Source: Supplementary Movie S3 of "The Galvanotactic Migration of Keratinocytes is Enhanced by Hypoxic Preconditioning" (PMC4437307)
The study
The authors culture primary keratinocytes from newborn BALB/c mouse skin, keep them in normal or reduced oxygen, then film and track them with or without an applied direct-current electric field (EF), a model of the fields found in skin wounds.

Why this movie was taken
It belongs to an experiment on how long cells are held in 2% O2 (3, 6 or 12 h) before filming in normal oxygen; the frames seen are labelled only for 6 h. Four panels: top, normoxia; bottom, 2% O2 for 6 h beforehand; left, no EF; right, EF, with an arrow from + (left) to − (cathode, right). The field is 50 mV/mm according to the text, not printed. Unstained, sparsely seeded cells in greyscale transmitted light; no fluorescent marker. Coloured lines are cell tracks; yellow arrowheads presumably mark direction of movement. Images every 3 min; printed clock 0 to 180 min. Scale bar 50 µm.

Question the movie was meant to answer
How do keratinocytes move with and without an electric field, and does prior low oxygen make any difference to their speed or direction?

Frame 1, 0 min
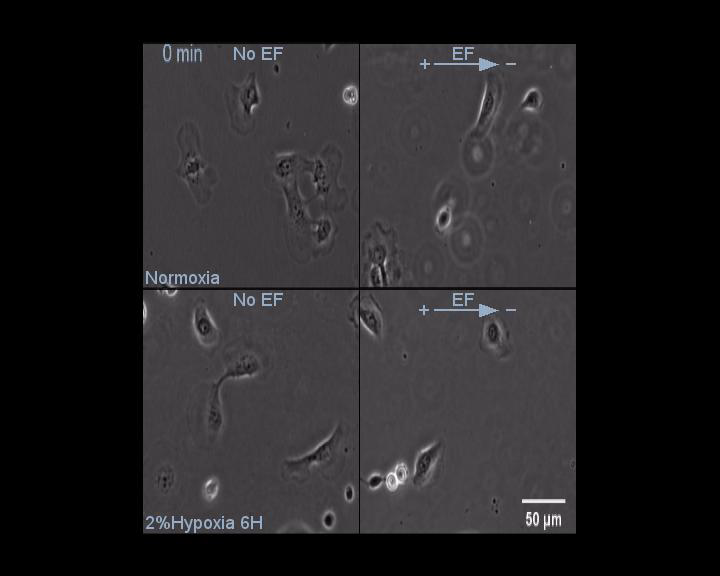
These are primary mouse keratinocytes, the epidermal cells that crawl to resurface a skin wound. In such cells, actin polymerisation generally pushes out a thin lamellipodium, integrins grip the substrate, and myosin II contraction pulls the body and rear along. Intact epidermis maintains a voltage that collapses at a wound, creating a lateral field with its cathode at the wound; in other work, human keratinocytes in a field keep lamellipodia facing the cathode (PMC5756539). The experiment asks whether 50 mV/mm biases that crawling, and whether 6 h in 2% oxygen leaves cells faster or better directed. Because filming is in normal oxygen, any difference would be a carry-over, perhaps through HIF-1α or reactive oxygen species, neither of which is visible here.

At 0 min the cells are already attached, but they share no common orientation. Normoxic cells without a field spread thin lamellae around granular, dark cell bodies, and several touch in a cluster that could constrain their movement. In the low-oxygen group without a field, two cell bodies remain joined by a narrow bridge, and a crescent-shaped cell carries a broad lamella on one side. In both field panels the elongated cells lie mostly oblique to the field axis, so no cathodal alignment is evident; the picture is stretched about 1.4-fold across the field (out-of-focus haloes are ellipses), which makes cells look more transverse, and cross-field travel longer, than they are. Compact, bright cells are poorly spread, perhaps loosely attached, dividing or dying. Shape alone cannot reveal speed or direction.

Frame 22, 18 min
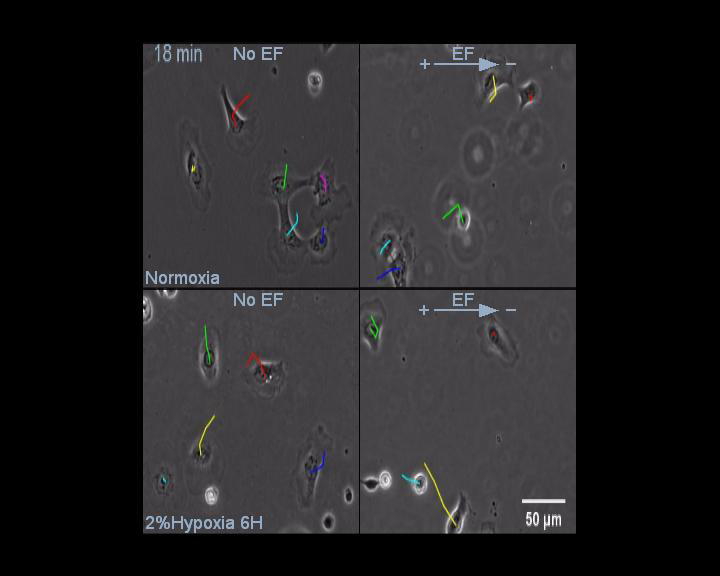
The keratinocytes are already crawling in both oxygen groups, and under the field a weak cathodal lean appears without a common heading. Without a field, the low-oxygen pair breaks its bridge within 3 min, and the two cells end up farther apart; late abscission or rupture of a stretched contact would both fit. The crescent-shaped cell turns while its lamella reshapes, probably as actin protrusion shifts around its edge. The normoxic cluster stays linked by concave, apparently tensioned edges, whereas the single cell above it moves about 30 µm.

Under the field, three normoxic cells gain roughly 10–25 µm cathodally, and the long one retracts its tail before spreading a lamella cathodally. One low-oxygen cell covers about 60 µm obliquely, over 3 µm/min, gaining almost 40 µm toward the cathode; another loops back, and a third barely moves its body while its lamella extends obliquely cathodally. A rounded cell leaves its rounded neighbour and shifts about 20 µm cathodally without visible lamella, while the neighbour edges anodally, so uniform drift is unlikely. Loose cells can still be displaced: one rounded normoxic cell travels about 40 µm without any field. Eighteen minutes and so few cells cannot establish an oxygen effect.

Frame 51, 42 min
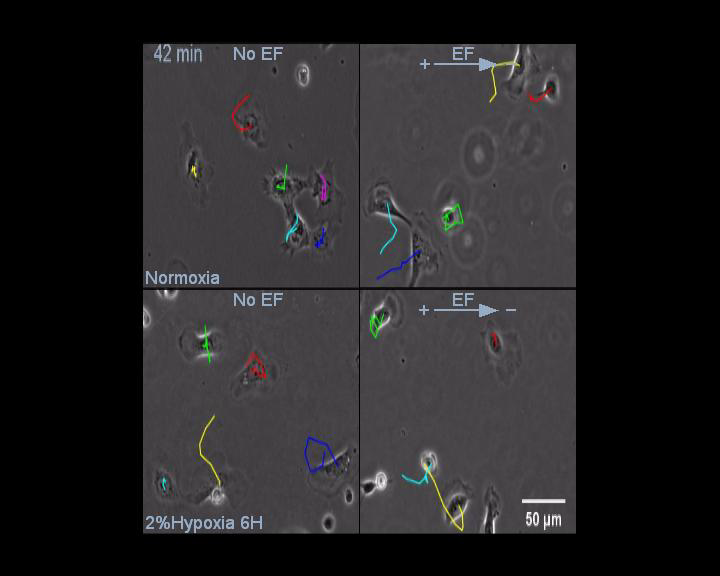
Cathodal bias is beginning to show in the normoxic field group: three cells each advance roughly 25–30 µm toward the cathode, while a fourth moves mainly across the field and stays joined to its neighbour by a stretched process. A poorly spread cell there loops back anodally, which argues against uniform drift carrying everything.

Low-oxygen cells look motile but not yet clearly directed. Without a field, the fan-shaped cell covers about 75 µm in 24 min but ends only about 30 µm away. Its lamella swings around the cell ahead of each turn, as if the actin-protruding front, rather than the body, steers. Another reverses, then spreads lamellae on opposite sides, probably a competition between two fronts; a third reaches a rounded cell.

Under the field, the fast cell meets another spread cell between about 21 and 36 min, their lamellae pressed together; it then spreads a new lamella away from the contact, across the field, and the two have parted by 42 min. Contact inhibition of locomotion probably explains this reversal better than the field does. Another cell enlarges its lamella but barely advances.

The touching normoxic cells without a field mostly jitter in place, so contact may be limiting their displacement, which complicates any comparison of oxygen groups.

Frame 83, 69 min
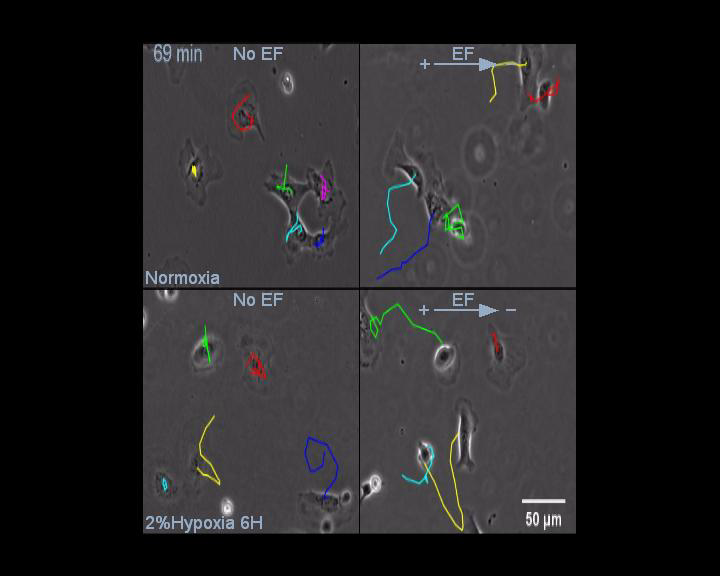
Under the field, one low-oxygen keratinocyte has now become strongly directed. After circling in place, it runs about 75 µm toward the cathode in 27 min, roughly 3 µm/min. Its body repeatedly lengthens across the field and rounds up, while a lamella often lies on its advancing side. That suits broad actin protrusion with repeated rear contraction, though neither is seen directly.

The response is not shared. The fast cell travels about 60 µm mostly across the field, stays in contact with the rounded cell from about 51 to 60 min, then swings its lamella away and is separate by 63 min, perhaps a second case of contact inhibition of locomotion. Another cell spreads a lamella but hardly moves. The rounded cell stays close to home, and the untracked rounded body behind it keeps creeping anodally, so steady cathodal drift is not carrying loose cells.

In the normoxic field, one cell gains another 30 µm cathodally and moves nearly as far across the field, a second gains about 15 µm but moves twice as far across, and neighbours collide. Without a field, low-oxygen cells still roam, one backing away from its rounded neighbour, while the normoxic cluster stays put.

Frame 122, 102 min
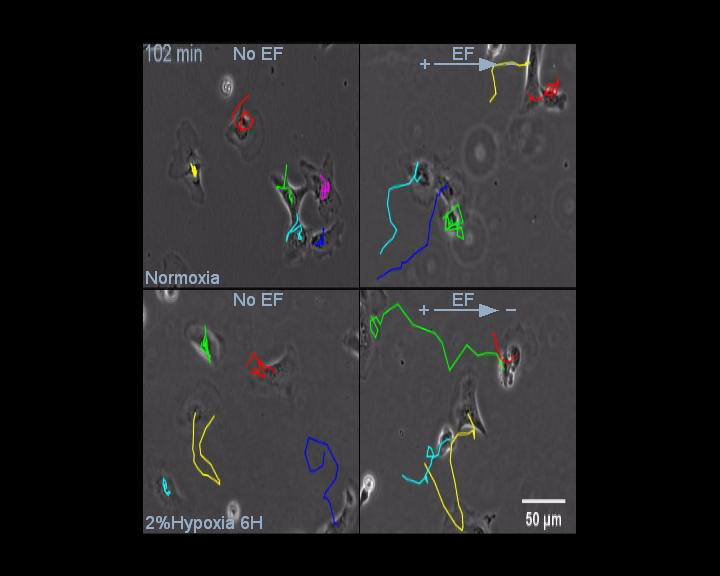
Cathodal bias has now spread beyond one cell in the low-oxygen field group: all four tracked keratinocytes end nearer the cathode. The fastest gains about 70 µm in 33 min, a little over 2 µm/min, despite one cross-field zigzag. It often keeps its long axis across the field, so it travels side-on, probably with actin protruding along its broad cathodal edge. The cell ahead, previously almost static, shifts about 15–20 µm before the two come together at 93–96 min, then both compact, suggesting contact-triggered contraction.

The formerly rounded cell elongates and crawls about 20 µm, so active migration now fits it better than drift. The long cell retracts its tail between 84 and 90 min, while its lamella keeps pointing across the field.

In the normoxic field, one cell advances about 18 µm cathodally and about as far sideways; its touching neighbours mostly loop or compact. Without a field, a low-oxygen cell doubles back about 45 µm, motile but undirected. Spread normoxic cells barely move, although a loosely attached, rounded one has by now been displaced about 145 µm from its start, so travel by rounded cells is weak evidence of crawling or guidance. Contact and small numbers still confound the oxygen comparison.

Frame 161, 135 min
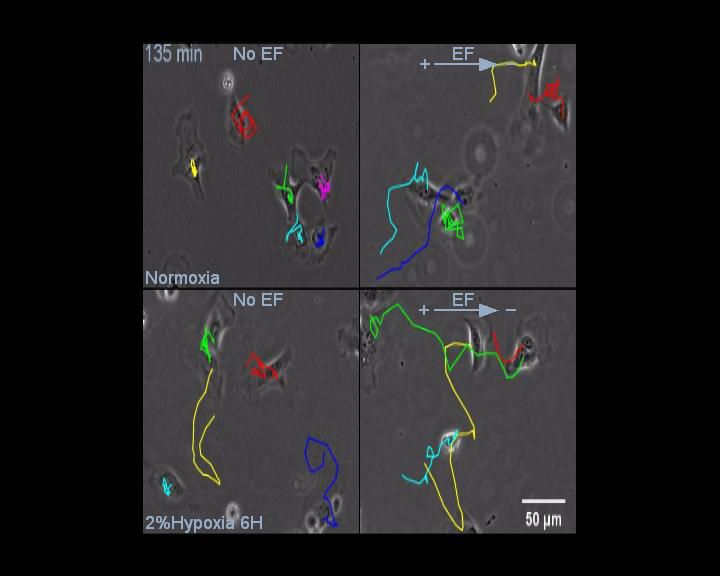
The low-oxygen keratinocytes under the field now show that cathodal bias can act by correcting a heading rather than holding it. The most mobile cell first follows the lamella it had already pointed across the field, covering about 55 µm sideways and losing about 30 µm toward the anode by roughly 120 min. By then a lamella lies on its cathodal end; the cell draws its rear into a bright crescent, and gains about 30 µm in 12–15 min, over 2 µm/min. Probably an established actin front persists until it weakens and the field biases the next one; a spontaneous turn is also possible.

The collided pair stays in contact, but the trailing cell swings around its neighbour and gains about 20 µm cathodally, so contact has slowed and not stopped it. The small crawler rounds up by 117 min and stalls, without dividing.

In the normoxic field, cells gain at most about 10–20 µm cathodally, and they stay entangled; one remains tethered to its neighbour by a long process until about 135 min. Without a field, one low-oxygen cell moves about 40 µm to meet a neighbour, and normoxic cells mostly circle or jitter.

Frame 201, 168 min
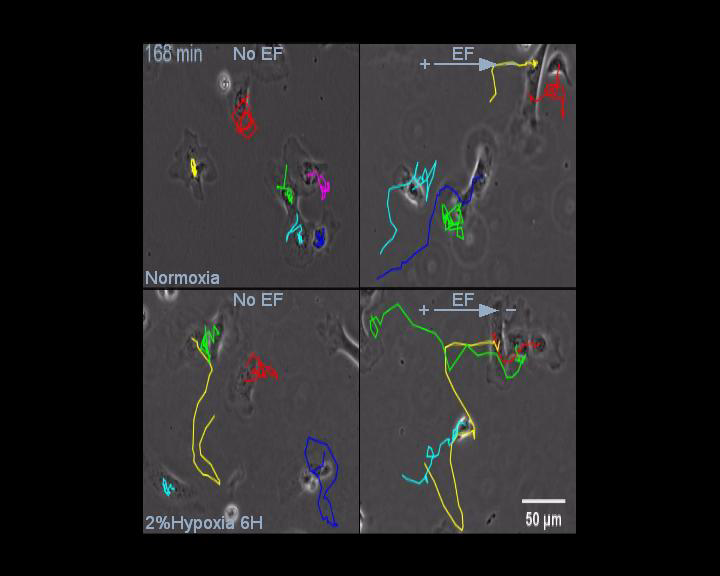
Under the field, the low-oxygen keratinocytes still migrate cathodally, but their neighbours now limit how far they get. The most mobile cell stretches into a narrow bar across the field and advances side-on, gaining about 30 µm; it slows as it meets the pair ahead, then flattens. Crowding or contact inhibition would explain that stall. In the pair, the cell nearer the cathode moves forward roughly 20 µm while the one between stays almost in place. The small crawler remains compact and gains about 10–15 µm.

In the normoxic field, the stretched process joining two cells gives way between about 156 and 159 min. The anodal partner then swings back, covering roughly 35 µm, consistent with recoil or repolarisation away from contact, while the other lengthens obliquely to the field, about 20 µm cathodal of where it was. Another first pulls free of its neighbour, then moves about 40 µm across the field, so cathodal bias remains partial.

Without a field, low-oxygen cells stay mobile: one returns about 45 µm to within about 20 µm of its start, with rounded bodies clinging to its edges and carried along. Carry-over motility is therefore plausible, but crowding and few cells limit the comparison.

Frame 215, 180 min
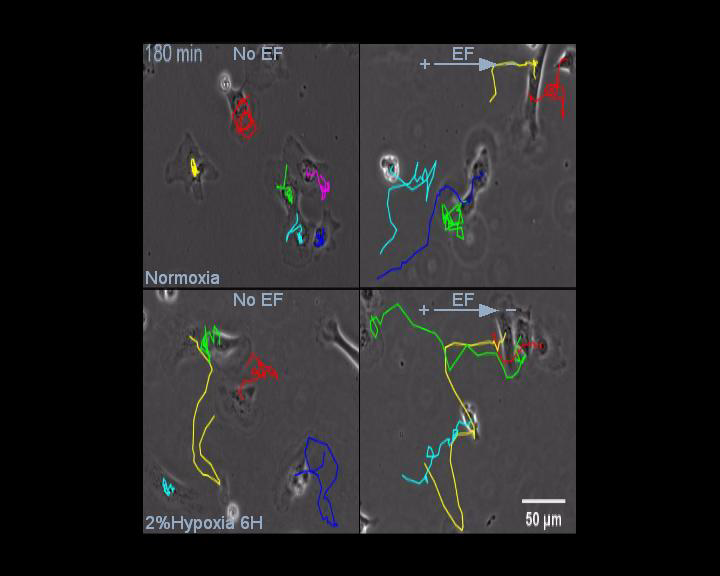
The final 12 min show how readily a normoxic keratinocyte under the field can lose its heading. The cell that had recoiled from its broken contact pulls in, becomes round and bright within 3 min, and ends about 30 µm away, mostly anodally. It moves about 20 µm in the first 3 min, nearly 7 µm/min, and after 174 min stays put with a lobed edge. That is faster than the crawling seen earlier, so probable rear release, contraction and partial detachment fit better than directed migration; early mitosis or death cannot be excluded, and no division appears. Its former partner does not rejoin it, ending about 100 µm nearer the cathode while touching a third cell, so the break was followed by lasting separation.

Low-oxygen cells under the field now mostly shuffle: the crowded trailing cells shift about 15 µm, largely across it, while the leader stays put. Their full tracks still gain about 50–170 µm cathodally, against roughly 10–125 µm for clearly traceable normoxic cells.

Without a field, low-oxygen cells keep reorienting fan-like lamellae without a shared heading. The movie fits carry-over motility plus field guidance, but few cells and unequal crowding prevent proof.

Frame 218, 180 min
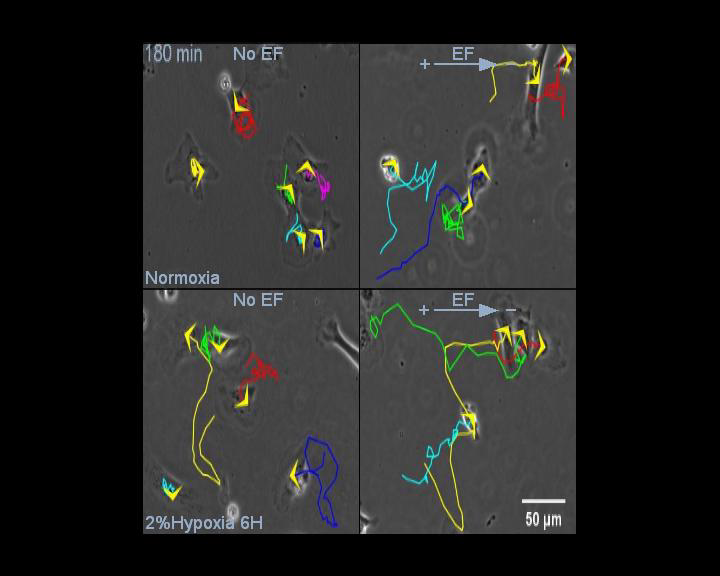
The keratinocytes do not change here: the clock stays at 180 min, cell shapes and tracks are the same, and only arrowheads have been added at the track ends. No new migration or repolarisation can be inferred.

The arrowheads presumably summarise heading, and they vary even under the field. Among low-oxygen cells, the leader's points cathodally, whereas those of the two crowded cells behind it point mainly across the field. This fits a field that biases repeated choices of front, probably by tipping where actin protrusion is favoured, while contacts and existing polarity still set the heading of the moment. Net displacement is therefore the better measure of guidance.

Without a field, low-oxygen tracks include long, looping excursions, while normoxic tracks stay mostly compact. That fits oxygen history affecting motility and the field affecting direction, but normoxic clustering and the small sample leave this unproven, and no molecular pathway is visible.

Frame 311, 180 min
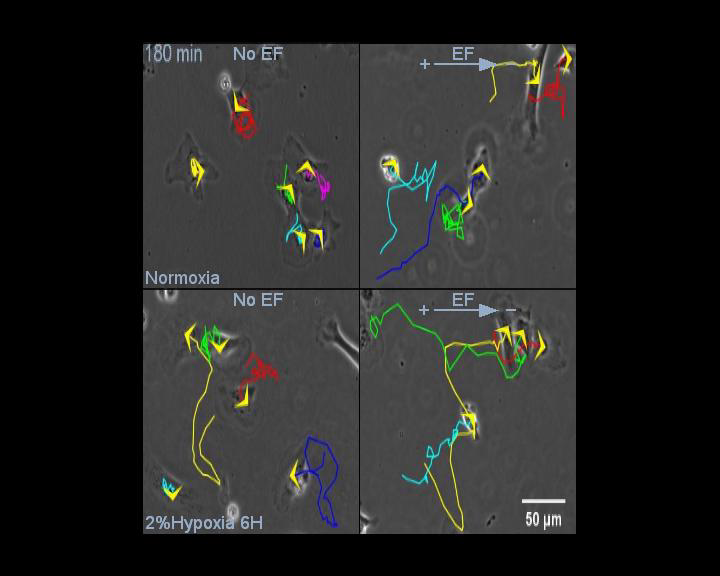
The keratinocytes show no further change: the clock is still at 180 min, and cell shapes, contacts and tracks are the same. This is a held final image, so it says nothing about whether migration would have continued, slowed or stopped.

The completed tracks do refine one earlier point. Clustering cannot fully explain the low normoxic motility without a field, because the isolated, well-spread cell stayed within roughly 10 µm of its start, and the other isolated cell only circled within about 40 µm. The first cell's lamellae extend to several corners, so competing actin-rich fronts probably pull against one another, leaving it without a dominant leading edge; strong adhesion would also fit. Equally, one low-oxygen cell without a field barely travelled and two others stayed within about 50 µm, so only two of the five roamed widely and prior hypoxia did not mobilise every cell.

The reading remains that low-oxygen history may raise motility while the field biases direction, with large cell-to-cell variation and too few cells to prove either.

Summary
Keratinocytes crawl by repeatedly choosing a front: a thin lamella, presumably actin-driven, spreads on one side and the body and rear are drawn after it. At 0 min the cells were attached, with no shared orientation. Without a field, spread normoxic cells, clustered or isolated, mostly jittered or circled through 180 min. Two of five low-oxygen cells roamed widely and reversed, one covering about 75 µm between 18 and 42 min and ending close to its own start, but they shared no heading.

Under the field, normoxic cells showed a modest cathodal bias by 42 min, mixed with movement across the field. One low-oxygen cell gained almost 40 µm cathodally by 18 min, then reversed after meeting a neighbour. Another ran cathodally at about 3 µm/min by 69 min, and all four tracked cells lay nearer the cathode by 102 min. The first drifted anodally until about 120 min, then corrected its heading. After about 156 min, contacts stalled several low-oxygen cells, while one normoxic cell recoiled, rounded up and lost its heading. The field therefore seems to bias successive choices of front, while contact and existing polarity limit the response.

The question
The movie answers partly. Without a field, neither group shared a direction, and two low-oxygen cells travelled much farther than any spread normoxic one (tracks at 42, 135 and 180 min). With the field, cells tended to end nearer the cathode. All four low-oxygen cells gained roughly 50–170 µm, against about 10–125 µm for clearly traceable normoxic cells, so cathodal displacement looks stronger after low oxygen, though the ranges overlap. Passive drift is unlikely to explain it, because loose rounded cells moved anodally under the field, or far without one. A companion movie of the study leans the same way: under a field, four of five 2% oxygen cells gained about 100 µm or more cathodally, and normoxic cells less than that. In other work, 2% oxygen increased the movement range of keratinocytes (PMC5221764). This suggests that prior hypoxia raises speed and perhaps directedness. It is not proof: there are only four to six tracked cells per panel, clustering differs, three of five low-oxygen cells without a field stayed local, and other pretreatment times are not shown. The picture is also stretched about 1.4-fold across the field, so uncorrected tracks overstate sideways travel.

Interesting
First, low-oxygen cells often advanced cathodally with their long axis across the field (clearest at 135 and 147 min, and still clear once the stretch is allowed for). A normoxic cell took a similar shape around 45–54 min, so it is not special to low oxygen. A broad front facing the cathode could explain this. The shape is clear, the mechanism a guess; live actin imaging with Rac or Arp2/3 inhibition would test it.

Second, one low-oxygen cell kept an off-axis heading until about 120 min, then turned cathodally. Established polarity might delay the field's influence until a front weakens; with one clear case, confidence is low to moderate. Reversing the field and relating turning delay to lamella age would separate this from a chance turn.

Third, low-oxygen cells turned or stalled on meeting neighbours (21–42 min, 51–63 min and after 156 min), although one passed around its partner. Contact may compete with electrical guidance, which matters for crowded wound edges. The turning and stalling are visible, with moderate confidence; their cause is uncertain. Varying density, or blocking cadherin adhesion or contact-dependent repulsion, under the same field would test it.

